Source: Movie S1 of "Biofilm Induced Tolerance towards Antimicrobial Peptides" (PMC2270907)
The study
The authors grow E. coli K-12 biofilms whose architecture differs because of IncF plasmids with normal or altered transfer pili, treat them with colistin (a membrane-active peptide antibiotic) or ciprofloxacin, and measure survival by viable counts and confocal microscopy.

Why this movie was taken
It follows a mature biofilm of strain AF504 gfp carrying the F plasmid, in a glucose minimal medium flow chamber at 30 °C, during colistin exposure. The related text uses 48 h biofilms and 25 µg/ml colistin; the caption gives no dose. Living cells express GFP (green); propidium iodide (red), added before/during imaging, marks dead cells. Single panel, confocal, apparently a shadow projection on grey. No green is visible in the first frame, so whether the GFP channel is displayed is unsure. The caption states one image every 15 min for 42 h; the file has more distinct frames than that implies, so time per frame is unsure. No clock; scale bar labelled 10 (probably µm).

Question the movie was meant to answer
When and where in the biofilm do cells become propidium iodide-positive, and does the attached biomass change?

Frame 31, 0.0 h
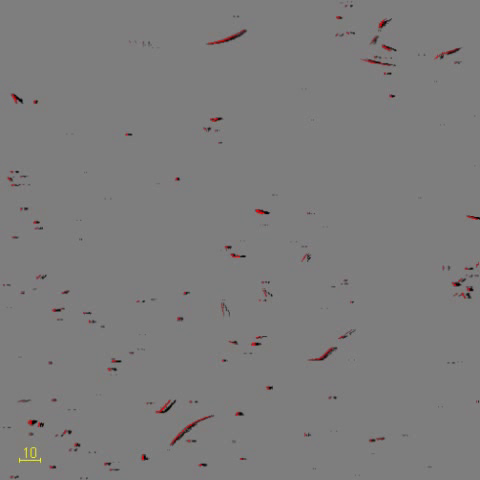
This is an E. coli biofilm in a flow chamber, held together partly by F pili, the thin conjugation filaments encoded by the F plasmid. In other work these pili promote cell-cell contact and a thick, three-dimensional biofilm (PMC5371073). Medium feeds the biofilm from the flow side, so cells at different depths probably differ in growth and physiology. Colistin binds lipopolysaccharide in the outer membrane, displaces the divalent cations that bridge it, and goes on to disrupt the inner membrane. Propidium iodide, which intact membranes exclude, can then reach the DNA, so its signal reports lost membrane integrity. The test is where that barrier fails first, and whether the dead cells stay attached.

Membrane failure is still rare, but it is already rising: the first images show about 30 stained objects, and by the labelled zero there are about 70. Most are short rods or specks. A few stained filaments reach roughly 20 µm, probably cells that kept elongating without dividing, and several of them were positive from the first image, so they fit older, background death. The newcomers gather mainly at one upper corner and along the opposite flank and lower side, which looks more like the beginning of colistin killing than random turnover, although the movie has no untreated control. The empty-looking space need not be cell-free: no GFP signal appears, so the living biomass is probably present but not displayed. The dark companions are projection shadows, not additional cells.

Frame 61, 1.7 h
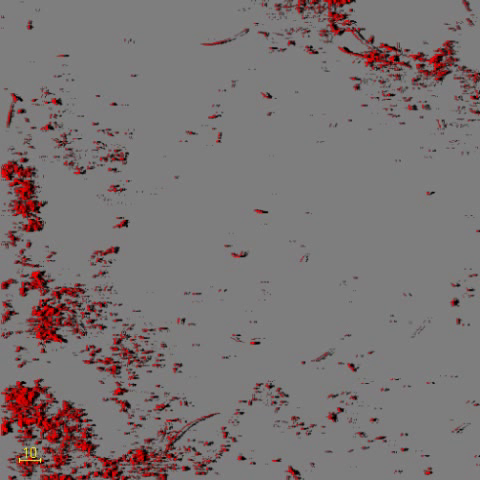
Colistin is probably now breaching membranes across whole groups of cells, because propidium iodide-positive cells accumulate far beyond the sparse turnover seen at the start. They gather in discrete patches, along one flank and its lower corner and in a curved band at the opposite upper corner. A few stained cells appear first, then neighbours join them until the patches are nearly solid, with the strongest build-up in the second half of the interval. The centre stays sparsely stained.

Death is therefore local rather than a uniform sweep. The patches may be dense microcolonies whose cells share a vulnerable physiological state, or places where drug or dye arrived sooner; without GFP or clear depth, the movie cannot separate these. Cells differing in position would also cross the lethal threshold at different times as colistin binds and accumulates.

The patches fill in place and several filaments keep their positions, so many dead cells remain attached. Some filaments fade, perhaps from DNA loss or bleaching.

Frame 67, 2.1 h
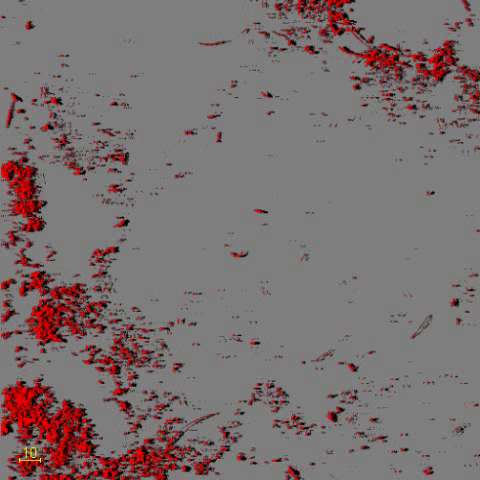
The membranes of more cells are failing in and beside the patches where killing had already begun, so death is still spreading locally. The two clusters along the flank become more solid as propidium iodide fills gaps between stained cells, and new single positives appear around the middle cluster, mostly on its side facing the centre. The curved band at the opposite corner thickens more modestly. Colistin bound to neighbouring cells is probably crossing the lethal threshold one cell at a time; brighter staining of cells already breached could add to the filling. The centre stays sparse, with no advancing front across it.

The rise comes as one step after near-identical images, probably a repeated exposure rather than a biological pause.

Clusters and many isolated cells hold their positions, so the dead biomass shows no visible detachment. Filaments change inconsistently: one loses part of its stained length while another becomes clearer, which weakens simple bleaching as the explanation and makes changes in focus or display threshold plausible.

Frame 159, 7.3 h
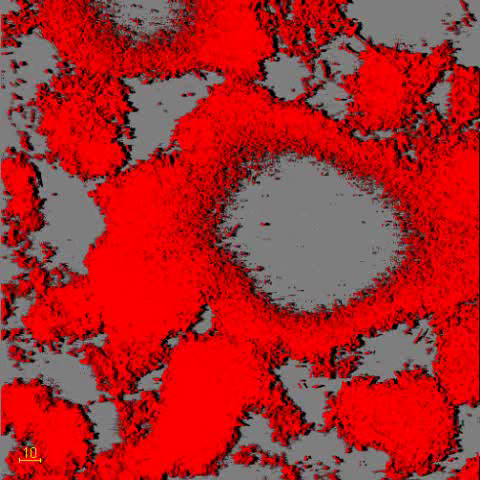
Membrane failure now advances inward through the microcolonies as a front. Propidium iodide-positive cells first form a thin rim along the channel-facing borders of a large central region. The rim then thickens almost entirely on its inner side, through scattered newly stained cells, leaving a shrinking unstained core about 80 µm across at its widest. Smaller colonies fill completely sooner, and a second core shrinks at the upper edge. The sparse centre I described earlier is therefore probably a large, undisplayed living microcolony, with the early patches marking thin colonies and colony margins.

Colistin probably reaches exposed cells first and is slowed inward as lipopolysaccharide soaks it up, so killing time scales with distance from the channel. A gradient in physiology is a serious rival: in planktonic E. coli, the related polymyxin B binds cells with or without glucose but kills stationary-phase cells only when a carbon source is available (PMC12578643), so starved core cells could die late even after the drug arrives. Slow dye entry looks less likely as the whole cause, because a few cells over the core are positive from the start and another becomes bright there about 20 µm ahead of the front, unless these lie on the colony surface.

The channel outlines hardly change, so the dead cells remain attached. Yet most of the early positives over the core fade before the front reaches them, so a dead cell does not keep its stain indefinitely. Whether the core is tolerant or simply not yet reached is still open.

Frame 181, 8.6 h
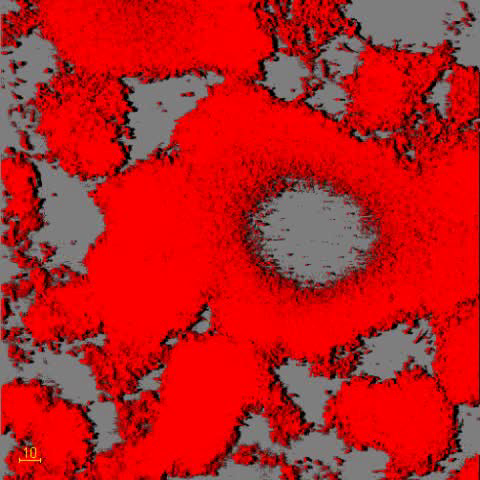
The membrane-failure front keeps closing inward, and the colony at the upper edge has now been stained right through. Its core was therefore not permanently protected: its cells held out longer but did not escape. The large central core narrows from roughly 80 to 55 µm across, losing ground on all sides, slightly faster toward the end. Its edge stays ragged, with scattered positives just ahead and denser staining behind, as expected if neighbouring cells cross the lethal threshold at slightly different times.

One stained cell inside the core stays in place until the front reaches it, so the core is being converted cell by cell rather than squeezed smaller. The dense staining left behind supports my reading that cells already packed this region.

Steady inward progress fits colistin breaking through as outer cells saturate, and the converging geometry could explain the late quickening; delayed dye entry remains possible. The colony outlines hold, so killing still causes no visible detachment.

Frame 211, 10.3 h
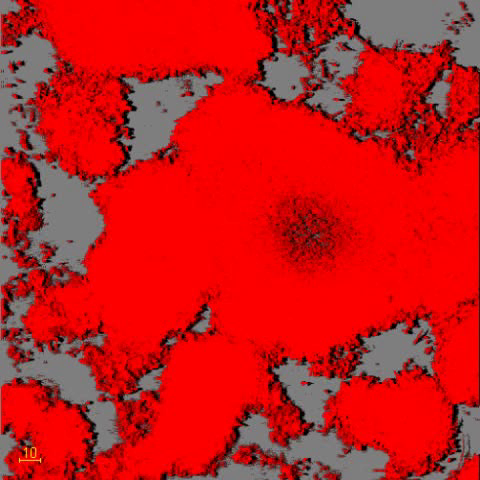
The large microcolony's core has now lost its last propidium iodide-free zone, so its cells were delayed in dying rather than permanently protected, unless slow dye entry set the timing. The core shrinks from about 55 µm to about 30 µm, then turns into a dim, speckled patch of stained cells.

The pattern changes as it closes. Earlier, the margin did most of the advancing, but now single positives appear throughout the remaining core, and the final part fills almost together. Colistin converging from all sides could bring these last cells to the lethal threshold at nearly the same time, with less unsaturated lipopolysaccharide left to absorb it. Cells dying above or below the core in this projection could look similar.

The surrounding colony stains more evenly as stragglers become positive and dye accumulates. Its outline holds, so the dead biomass stays attached. Isolated survivors cannot be ruled out, because living cells are not displayed.

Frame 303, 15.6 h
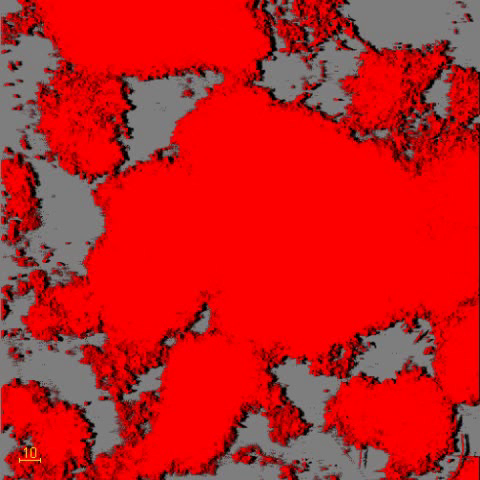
Killing, as propidium iodide reports it, has run its course. The last cells in the large microcolony's core become fully stained within about the first two hours, its speckles filling in throughout the patch rather than from one side. This fits my view that these cells crossed the colistin threshold nearly together, though dye slowly reaching cells that were already dead remains possible. After that the colony interiors stay uniform, and no unstained region reappears, so no regrowing survivors are evident. The signal is saturated, however, and could hide a few living cells.

The large colonies stay in place after staining completes, so membrane failure does not by itself dissolve the biofilm. Matrix, F pili and entangled dead cells probably still hold it together. But the stained footprint has peaked and begins to shrink, from about 77% to 74% of the field. Most of this comes from single cells and thin clusters along the flank and in the channels, which thin out or vanish, while colony rims recede only slightly. Flow may be removing weakly attached dead cells, or their DNA may be degrading or the dye bleaching until they fall below the display threshold.

A short, thin stained filament becomes visible in the channel beside a small colony far from the flank. It is probably a dead filamentous cell or released DNA snagged there.

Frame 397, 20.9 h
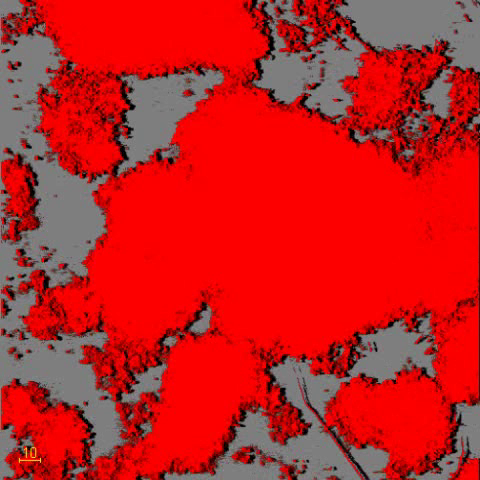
The dead biofilm is now mostly static: the large colonies stay uniformly propidium iodide-positive and keep their positions, with no visible regrowth or breakup. Their cohesion therefore outlasts membrane integrity by many hours.

Slow loss continues, taking the stained footprint from about 74% to 71% of the field. The smaller, looser colonies become more textured, gaps open in the thin material beside the large microcolony, a few faint cells in the channels disappear, and colony rims recede by about a micrometre. Most remaining cells hold their positions, so gradual DNA leakage or degradation, or dye bleaching, probably explains much of this, with occasional detachment still possible.

A stained thread also builds up in a channel between colonies, while the shorter filament seen there earlier fades. A dotted trace strengthens first toward the edge of the field, covering about 35 to 40 µm by 18 to 19 h, and then extends toward the large microcolony until it is about 60 µm long, its newest end still faint. A living filament growing there should exclude the dye, so this is more likely DNA released by lysed cells that flow gathers and stretches into a strand, or a dead filamentous cell settling or taking up stain. Gradual lengthening favours an accumulating strand, but entry into the imaged depth could look similar. The second line beside it is its projection shadow.

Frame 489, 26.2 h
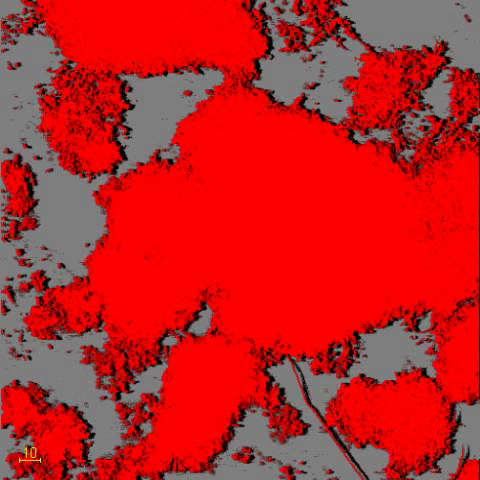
The dead biofilm stays essentially intact, with only slow erosion of the propidium iodide signal. The large colonies keep their positions and no unstained region opens, so nothing suggests survivors regrowing, although unstained living cells would not be displayed.

The losses again fall mainly where cells are sparse: a few isolated cells in the channels fade or vanish, and a gap widens near the lower end of the small colony at the flank. The large microcolony also becomes slightly more speckled near the side opposite that flank. Because its cells stay in place, gradual DNA degradation or leakage, or dye bleaching, explains this better than detachment.

The thread completes its extension: its faint, dotted end fills in within about an hour or two and becomes a continuous stained line reaching the edge of the large microcolony, while its course hardly changes. It has probably become anchored there, or the anchored part has only now collected enough stained DNA to show. Its persistence under flow fits a tethered DNA strand or dead filament, but the movie cannot tell which.

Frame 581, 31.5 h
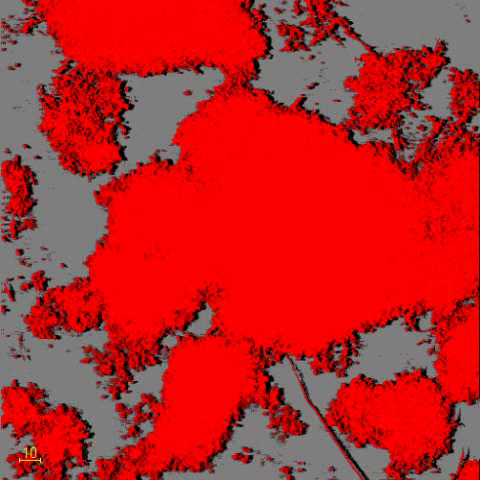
The killed biofilm keeps its architecture, while propidium iodide signal continues to drain slowly from its thinnest parts. The loose cells bridging the large microcolony and the colony below it separate into smaller clumps as gaps widen between them, and several isolated cells in the channels shrink or vanish. The small colony near the upper flank and the edge of the large microcolony opposite that flank also become more speckled.

Most clumps thin in place, without shifting or leaving as a piece, which again favours DNA degradation, leakage or bleaching over detachment, although single cells may still wash away. The dense colonies need not be more stable: their saturated signal could hide a similar loss per cell.

The thread remains anchored at the large microcolony but looks thinner near that end, so it is probably losing stained DNA too. No stain-free region reopens, leaving regrowth without support.

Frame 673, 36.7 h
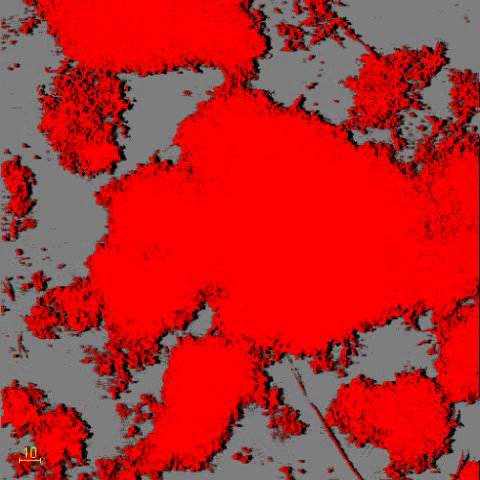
The killed biofilm is almost unchanged, so its cohesion now outlasts the end of visible killing by about a day. The large colonies keep their positions and uniform propidium iodide signal, and no stain-free region reopens. That argues against a large regrowing population, but not against scattered living cells, which the display would miss.

Slow signal loss continues at the loose margins, at about half its earlier pace. Gaps widen slightly in the thin material between the large microcolony and the small colony near its upper side, and that colony becomes slightly more textured. A few specks in the channels shrink while their neighbours stay put, still fitting DNA loss or bleaching better than bulk detachment.

The thread thins, and a break appears part-way along it, on the side nearer the large microcolony. The two parts still lie on nearly the same course, the strand having moved by only about a micrometre. It is probably a tethered DNA strand or dead filament losing stained DNA at a weak point; the apparent break could be a drop below the display threshold rather than severing.

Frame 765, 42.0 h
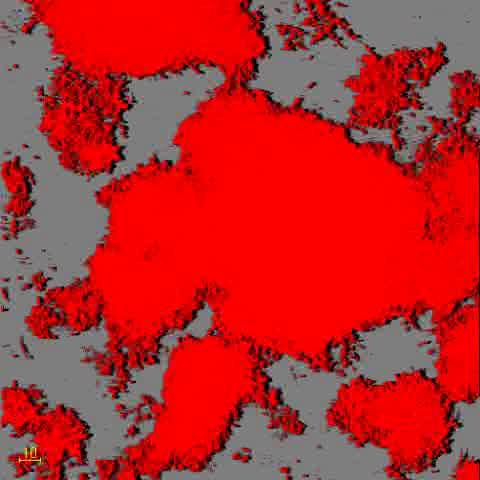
The killed biofilm ends the movie still attached, more than a day after the last core filled with propidium iodide. The large colonies keep their positions and uniform stain, with no visible sign of regrowth. Matrix, F pili and packed dead cells probably still hold them together, while loose material at the upper flank colony and in the channels thins only slightly; compression makes finer texture changes in the last frame unreliable.

The clearest change is that the thread breaks and is lost. It stays along its path for most of the interval. Then, in the next-to-last image, the weak point opens into a gap of nearly 10 µm, with the long outer piece still present and displaced by only about a micrometre. One image later the outer piece is gone, while a few stained remnants stay near the large microcolony and nearby specks hold. Flow probably pulled the severed piece away, leaving the anchored stub. Fading alone would not open a gap first and then remove a still well-stained strand in a single step.

Overall, membrane failure moved from colony margins to cores without visibly dispersing the bulk of the biomass, although the stained footprint has shrunk by about a sixth since its peak as rims and loose material lost signal. Whether a few unstained cells survived remains unknown.

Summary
The biofilm is a set of dense *E. coli* microcolonies separated by channels, probably held together by matrix and F pili. Colistin attacks the membranes, and propidium iodide (PI) marks cells whose barrier has failed. Label times are uncertain: the file opens six images before labelled 0 h, and at the caption's 15 min per image, intervals would be about 12% shorter. At 0 h only scattered cells and a few filaments are PI-positive, but their number has already doubled since the first image. By 1.7–2.1 h, clusters of positive cells fill in place. By 7.3 h, smaller colonies and colony margins are stained, leaving an unstained core about 80 µm wide in the large colony. The core narrows to about 55 µm by 8.6 h, becomes a speckled patch by 10.3 h and is solidly stained by about 12 h. The ragged front probably reflects neighbouring cells crossing a lethal threshold at slightly different times, as colistin penetrates past cells that bind it or reaches cells in different metabolic states. Afterwards, large colonies stay in place to 42 h, while rims and loose margins slowly lose signal. Stained dead cells therefore stay cohesive for more than a day.

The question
The movie answers this partly. The order of PI staining is clear: colony margins and small colonies first, cores last. Whether this is the order of death is less certain, because slow PI entry could produce a similar front and the projection hides depth; isolated cells that stain over the core ahead of the front weaken that alternative. PI can also mark living biofilm cells when extracellular nucleic acid is present (PMC6482146). Attached biomass shows no large loss, but it is not constant: the stained footprint peaks near 77% of the field at 10.3 h and falls to 74% at 15.6 h, 68% at 26.2 h and 63% at 42.0 h. Loose clusters lose most for their size, and large-colony edges recede by a few micrometres, through detachment, DNA loss or bleaching. Total biomass cannot be measured, since living cells are not displayed and the stain is saturated. A few survivors cannot be excluded: in *P. aeruginosa*, rare colistin-tolerant cells migrate onto the killed biofilm (PMC4762895). Without an untreated control, colistin's role is inferred.

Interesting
1. *A slow, outside-in front.* Its edge advances roughly 9–10 µm/h around 7–9 h, whereas a freely diffusing small molecule should cross such distances in seconds to minutes. Binding could set the pace: *E. coli* cells take up and retain far more of another antimicrobial peptide, LL37, than is needed to kill them, sparing others (PMC6298785). So could metabolism, because the related polymyxin B kills stationary-phase *E. coli* only with a carbon source (PMC12578643). Slow movement: confident; cause: uncertain. Test with labelled colistin, a range of doses, added glucose, and PI entry into pre-killed colonies.

2. *Stained filaments before mass staining.* Filaments up to about 20 µm long are PI-positive at 0 h, several from the first image. Stress such as the SOS response may have blocked division before death. Moderately sure they are cells; cause speculative. Test with an SOS reporter, *sulA* mutants and plasmid-free biofilms.

3. *A late thread.* After staining is complete, a strand builds up in a channel from the field edge toward the large colony, is at least 60 µm long by 20.9 h and reaches that colony by 26.2 h. A weak point appears after 31.5 h; at the very end it opens into a gap of nearly 10 µm, and one image later the outer piece is gone, leaving remnants near the colony. It may be released DNA or a dead filament, severed and carried off by flow. Breakage: fairly confident; identity: low confidence. Test with DNase, a membrane dye and changed flow.

